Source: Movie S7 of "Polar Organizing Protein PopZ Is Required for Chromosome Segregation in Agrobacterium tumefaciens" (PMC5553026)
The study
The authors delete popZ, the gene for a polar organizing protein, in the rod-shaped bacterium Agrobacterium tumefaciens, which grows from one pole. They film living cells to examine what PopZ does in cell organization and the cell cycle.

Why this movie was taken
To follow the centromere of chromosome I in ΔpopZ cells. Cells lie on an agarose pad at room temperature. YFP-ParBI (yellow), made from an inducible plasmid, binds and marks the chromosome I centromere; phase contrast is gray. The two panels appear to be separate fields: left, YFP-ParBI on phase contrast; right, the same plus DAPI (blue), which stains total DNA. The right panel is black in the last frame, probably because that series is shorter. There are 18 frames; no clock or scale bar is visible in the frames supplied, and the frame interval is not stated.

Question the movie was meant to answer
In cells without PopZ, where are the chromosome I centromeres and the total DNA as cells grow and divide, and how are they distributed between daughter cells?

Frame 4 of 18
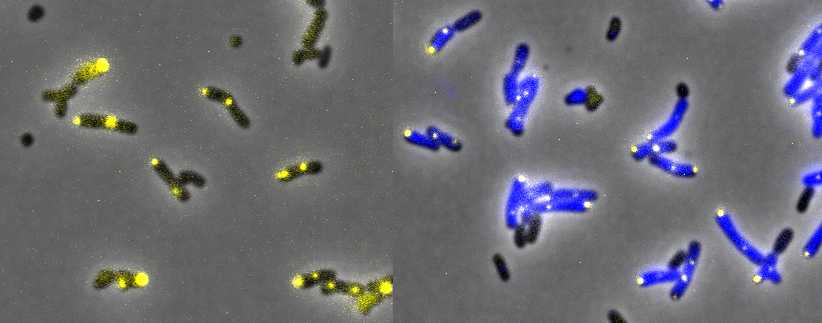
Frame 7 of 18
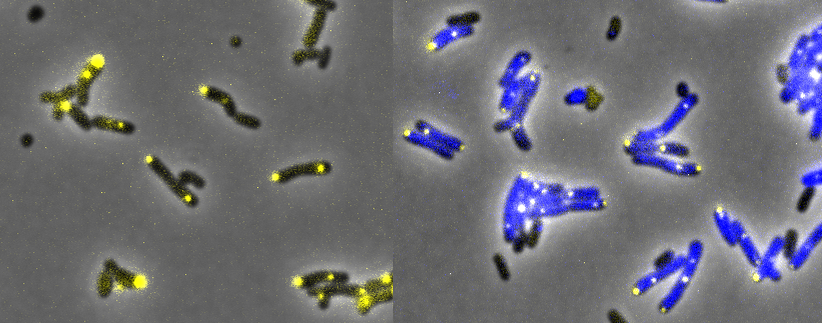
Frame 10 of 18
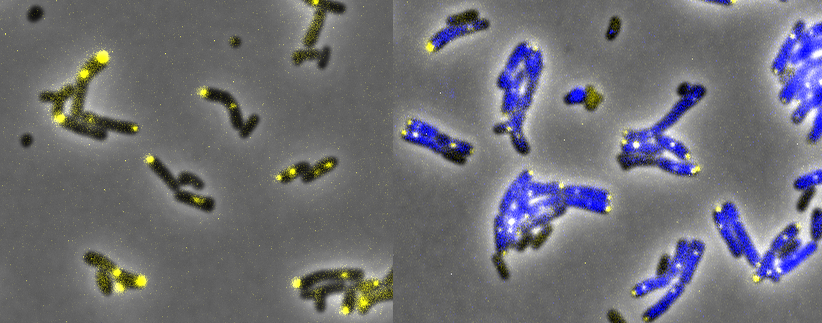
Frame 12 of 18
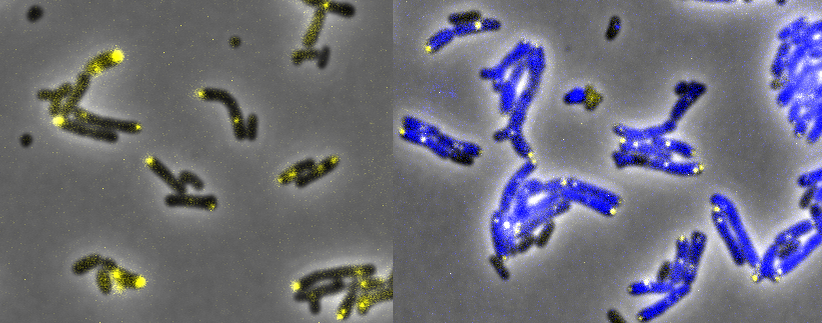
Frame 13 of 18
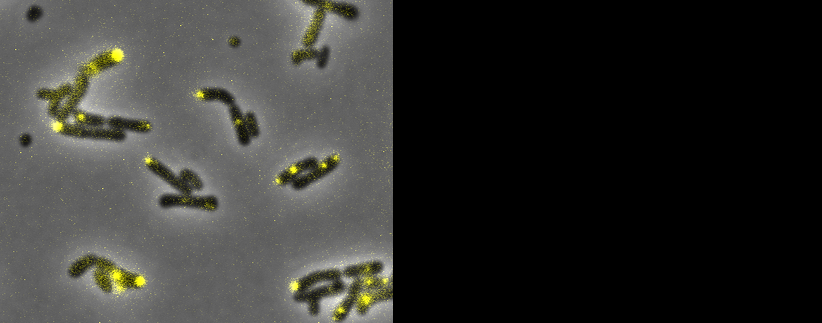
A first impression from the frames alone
The ParBI focus that travelled disperses around division, then re-forms as two sites. Seen: both rods have a compact focus near the far end in frame 7. In frames 8-9 it becomes a hazy signal through that half, while the opposite polar focus in the same cell stays comparatively compact. Foci return in frames 10-11, soon resolved as two per daughter in one pair, and as a polar plus a mid-cell spot in one daughter of the other. Because haze stays in one half, it is probably confined by a closing septum or bound to the nucleoid. Inference: the ParBI complex may partly come apart or spread when parS is copied, or when a centromere without polar capture moves during exposure.

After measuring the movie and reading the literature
Loose centromere spots blur, then reappear as two
In 2 of 4 bacteria lacking PopZ that could be followed, the glowing spot marking a loose chromosome centromere smeared out for one or two 20-minute frames around division and returned as two spots; similar smears also occurred long before division, and whether the complex really loosens or is only unresolved could not be tested.

The cause of the haze cannot be tested here: no movie carries a parS label, z-stack or septum marker, and no other opened movie shows ParBI without PopZ.

Agrobacterium without PopZ usually keeps one centromere at the old pole and leaves the other loose. The first reader saw the loose YFP-ParBI focus of two rods become hazy around division and return as two.

That is real in the pixels. In the side-by-side rod the focus lengthens from sigma 2.8 px (frame 7) to 5.4 and 4.7 px (frames 8, 9), and amplitude falls from 260 to 145 and 120. In the T rod it is still compact at frame 8 and hazy only at frame 9 (6.4 px, amplitude 50). Phase edges stay sharp and other foci stay bright. The count is modest: 2 of 4 rods that could be followed lose the compact core around division, while 4 of 4 show two sites afterwards. The left rod and a DAPI-field rod do so with no strong haze seen.

Other measurements also go against the description. The old-pole focus is not steady: it broadens in the side rod at frame 9 and dims in the T rod. Hazes occur 60-120 min before division in 2 of 3 left-field rods and revert to one loose focus (frames 3-5).

My best reading is that the loose centromere is unresolved in a single plane taken every 20 min: its copies are separating, or it is off-focus. In support, foci in PopZ-bearing cells filmed every 5 min widen before splitting, 4 of 4 though one only slightly. Against it, most of those keep a bright core, one moving focus stays compact throughout, and the T rod at frame 9 has no core. True loosening therefore stays possible, at about 20%. That parS is copied during the haze is inference.

The paper reports the outcome: loose centromeres duplicate in daughters and then gain the old pole (Fig. 4E-F). I found no mention of haze in the text, Fig. 4 or the supplement. Fig. 5, on the PopZ-bearing strain, I know by its legend and its movie only. Published relatives are diffuse-to-focal ParB switching in Bdellovibrio, focus splitting near division in mycobacteria and enlarged foci from unseparated parS in Caulobacter. What remains new is a brief haze in a few cells, with an ordinary likely cause.

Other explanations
1. Real transient loosening of the ParBI complex: about 20%. For: no compact core at T f9; flux roughly held at side f8; reversible hazes at T f4 and left f3. Against: not seen in 2 of 4 divisions; nothing separates it from blur.
2. Local depth change (tilted half or centromere at another height): about 25%, counted in the best reading. For: left f3 haze is broad both ways and spills over the outline; both T foci dim at f9. Against: phase edges stay sharp; cells are only about 13 px wide; side f8 and T f9 hazes are elongated.
3. Motion during exposure: about 5%. Exposure is not stated; smearing over many pixels would need very fast motion (inference).
4. Field-wide defocus, bleaching, clipping or repeated frames: not supported as sole cause.
5. Other or mixed causes, including over-production of plasmid-made YFP-ParBI: about 10%.
Confinement by a septum: not needed. Haze stays near the far end and T f4 has no visible septum; the movie does not test a barrier or nucleoid binding.

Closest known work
Nearest: PMC5553026 (source, opened). Same cells, same duplication and later docking; the 1-2 frame haze is what is left unreported.
PMC10547168 (opened, passages): Bdellovibrio ParB is diffuse in non-replicating cells and focal in growth phase. Same: diffuse-focal switch. Differs: species, long cell-cycle stage, also protein-level control.
PMC6007833 (opened, passages): M. smegmatis ParB focus splits, sometimes before cytokinesis. Same: splitting of a non-polar focus near division. Differs: no dispersal in the passages read.
PMC10120649 (opened, passages): Caulobacter parS release and separation; unseparated parS copies give an enlarged ParB focus. Same: unresolved copies. Differs: ParA variant at the pole.
PMC9239152 (opened, passages): Agrobacterium; secondary centromeres leave the Ch1 centromere just before duplicating. Differs: other replicons.
Found, not opened: PMC12511625, PMC5686542.

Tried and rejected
Field-wide defocus. Clipping as sole cause (fits leave out clipped pixels). A strict link to division (T f4, left f3; DAPI-field rod divides with a compact focus). Old-pole focus as stable control. Half-cell flux in the T rod (neighbour cell contaminates; f1 peak misassigned). The S8 f33 fits overlap (two fits near one pair), so their 4.0-4.4 px widths are approximate.

